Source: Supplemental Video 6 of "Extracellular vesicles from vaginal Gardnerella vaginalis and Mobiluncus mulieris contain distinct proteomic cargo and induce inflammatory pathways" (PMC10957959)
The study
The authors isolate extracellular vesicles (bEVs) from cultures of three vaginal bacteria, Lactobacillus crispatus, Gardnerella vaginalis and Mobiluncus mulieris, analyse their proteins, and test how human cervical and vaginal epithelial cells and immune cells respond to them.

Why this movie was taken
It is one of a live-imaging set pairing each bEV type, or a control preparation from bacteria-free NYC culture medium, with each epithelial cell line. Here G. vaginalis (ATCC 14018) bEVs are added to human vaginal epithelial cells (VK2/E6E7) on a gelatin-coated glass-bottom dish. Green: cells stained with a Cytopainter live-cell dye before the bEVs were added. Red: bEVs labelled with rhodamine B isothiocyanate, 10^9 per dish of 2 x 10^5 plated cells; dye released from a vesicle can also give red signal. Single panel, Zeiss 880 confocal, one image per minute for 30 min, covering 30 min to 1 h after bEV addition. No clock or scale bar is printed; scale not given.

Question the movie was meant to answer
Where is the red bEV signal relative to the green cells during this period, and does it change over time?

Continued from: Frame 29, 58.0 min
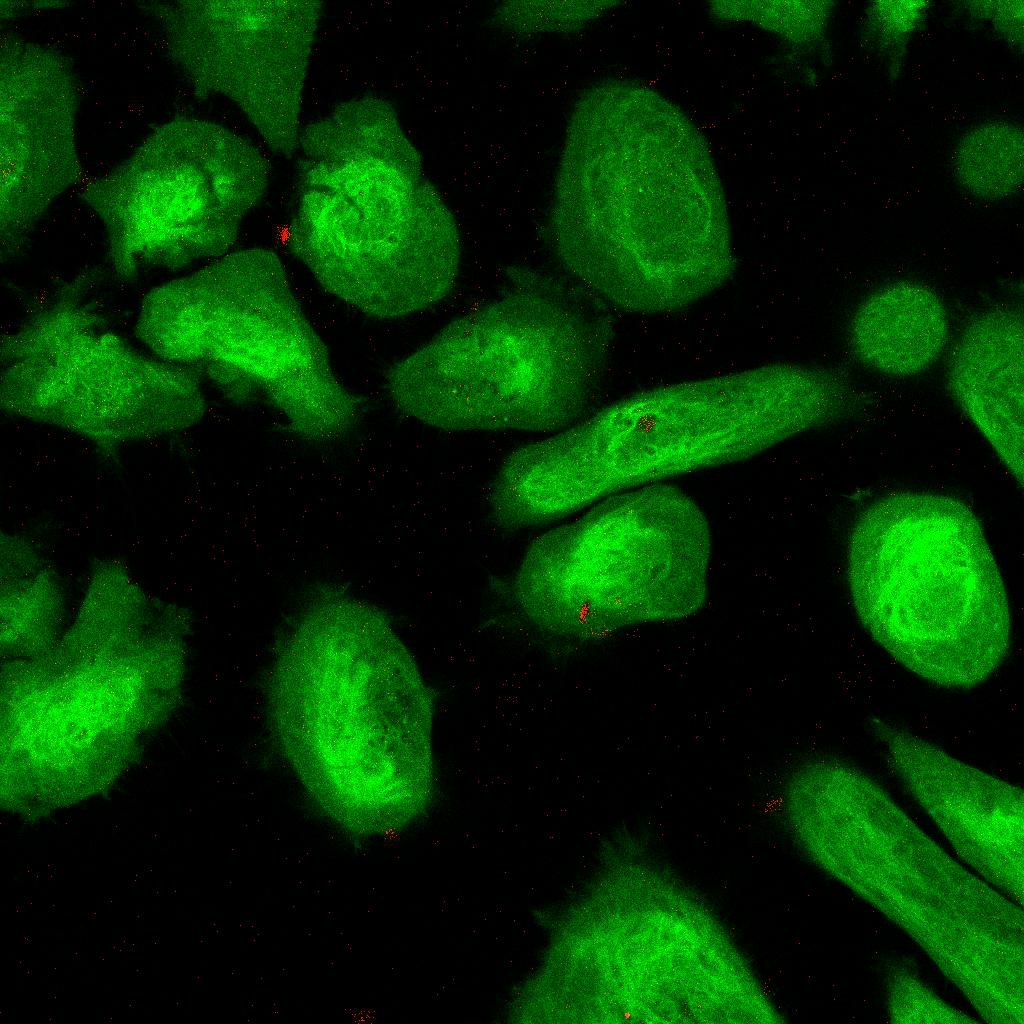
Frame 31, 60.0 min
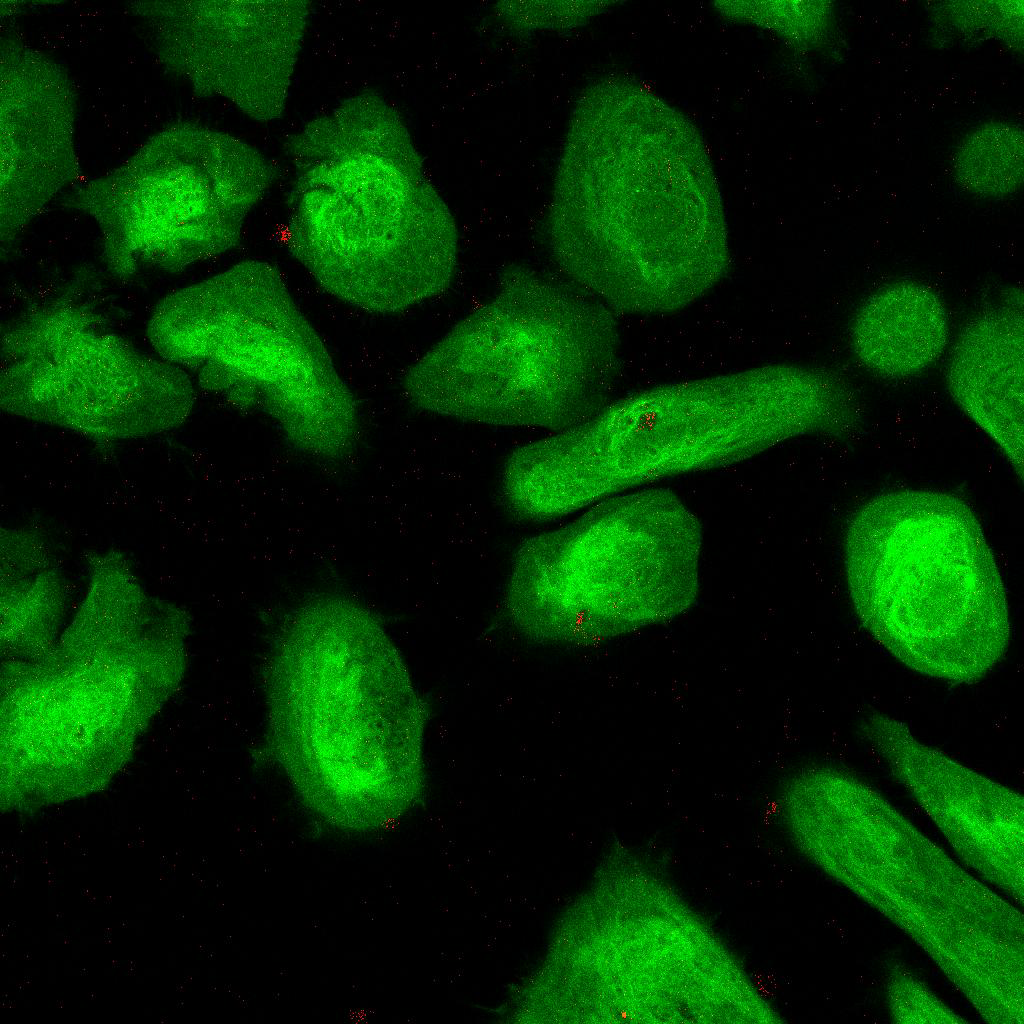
The VK2 cell with the largest bEV cluster ends the hour with the remaining signal mostly inside its outline, but no deeper, and with only about an eighth of the signal seen at 30 min. As the cell spreads leftward and its lower margin smooths over, the streak shifts left and downward with that margin and weakens by 60 min. This fits a cell spreading around or over bound bEVs, with much of the aggregate lost from the optical plane, better than transport inward; specks remain at the edge.

The elongated cell withdraws its left end slightly while its juxtanuclear hollow keeps its signal, still the best internalisation candidate. A patch on the lower oval cell follows its retracting margin, suggesting surface binding, while the patch beside the rounded neighbour stays put.

Crawling continues: an upper cell pulls in its tapered tail over these two minutes, probably by adhesion release and contraction.

Across 30–60 min, the bEVs rearrange locally and cell by cell, with durable signal in few cells and a flat cytoplasmic rhodamine level. Uptake is plausible in some cells, but one optical plane cannot prove it.

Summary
VK2 vaginal epithelial cells crawl by spreading lamellae and withdrawing tails, probably through actin assembly, adhesion release and contraction. The bEVs meet them as discrete clusters on cell margins, over cells and on the dish. At 30 min the largest cluster sat at one cell's edge, with arms over the cell. Its signal fell to about a quarter by 37 min, recovered to about 70% by 47–48, and ended at about an eighth; at 57–60 min mainly the strand over the cell remained, as the margin spread around it. Another cell wrapped a patch near its tip at 38 min, but the fold opened by 49 and left the patch outside by 52–53. One upper-left cell crawled off a fixed patch by 55–58 min. A juxtanuclear hollow in the elongated cell held signal from 30 to 60 min; another cell's bright juxtanuclear spot dropped out at 49–50, returned at 51 and faded. Focus shifts explain many changes. VK2 cells in the companion medium-control movie also move and withdraw tails, so crawling cannot be credited to bEVs.

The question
The movie answers this partly. The rhodamine signal is mostly punctate: at cell margins, on the dish, and within some cell outlines, sometimes in Cytopainter-poor hollows beside nuclei. Its position changes locally, and in-plane cluster signal tends to fall, but I saw no general shift into cells, and the diffuse signal in the cells stayed flat. The largest cluster's apparent move inside its cell (57–60 min) is mainly loss of its outer part plus spreading of the margin. The elongated cell shows the most durable intracellular-looking signal. The medium control shows fewer clumps, mostly off cells, but also one pocket of signal beside a nucleus, so such a pocket is not specific to bEVs. One optical plane cannot separate internal bEVs from surface-bound ones, nor can rhodamine distinguish vesicles from freed dye. Elsewhere, *G. vaginalis* vesicles were seen both on and inside VK2 cells after 24 h, checked by Z sections (PMC8593039); that does not show how much enters within an hour.

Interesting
1. A right-edge cell, spread with a visible perinuclear network at 30 min, shows a small, smooth round profile by 42 min. It could be rounding for mitosis, detaching or dying. I am fairly confident of the profile change but unsure of the cause, since focus contributes. Z-stacks with DNA and viability dyes, alongside medium controls, would test this.

2. The lower oval cell advances leftward with its Cytopainter-rich network toward the front and most hollows on the opposite side (46–54 min). Organelles may be polarised for migration; moderate confidence. ER, endosome and Golgi markers would identify them, and tracking would relate them to direction.

3. The elongated cell and the cluster-bearing cell stay closely apposed from 38 to 60 min, aligned along a narrow boundary, and another cell has moved up to the elongated cell by 60. They may be starting junctions or only crowding; low confidence. Live E-cadherin imaging with calcium depletion would distinguish these.

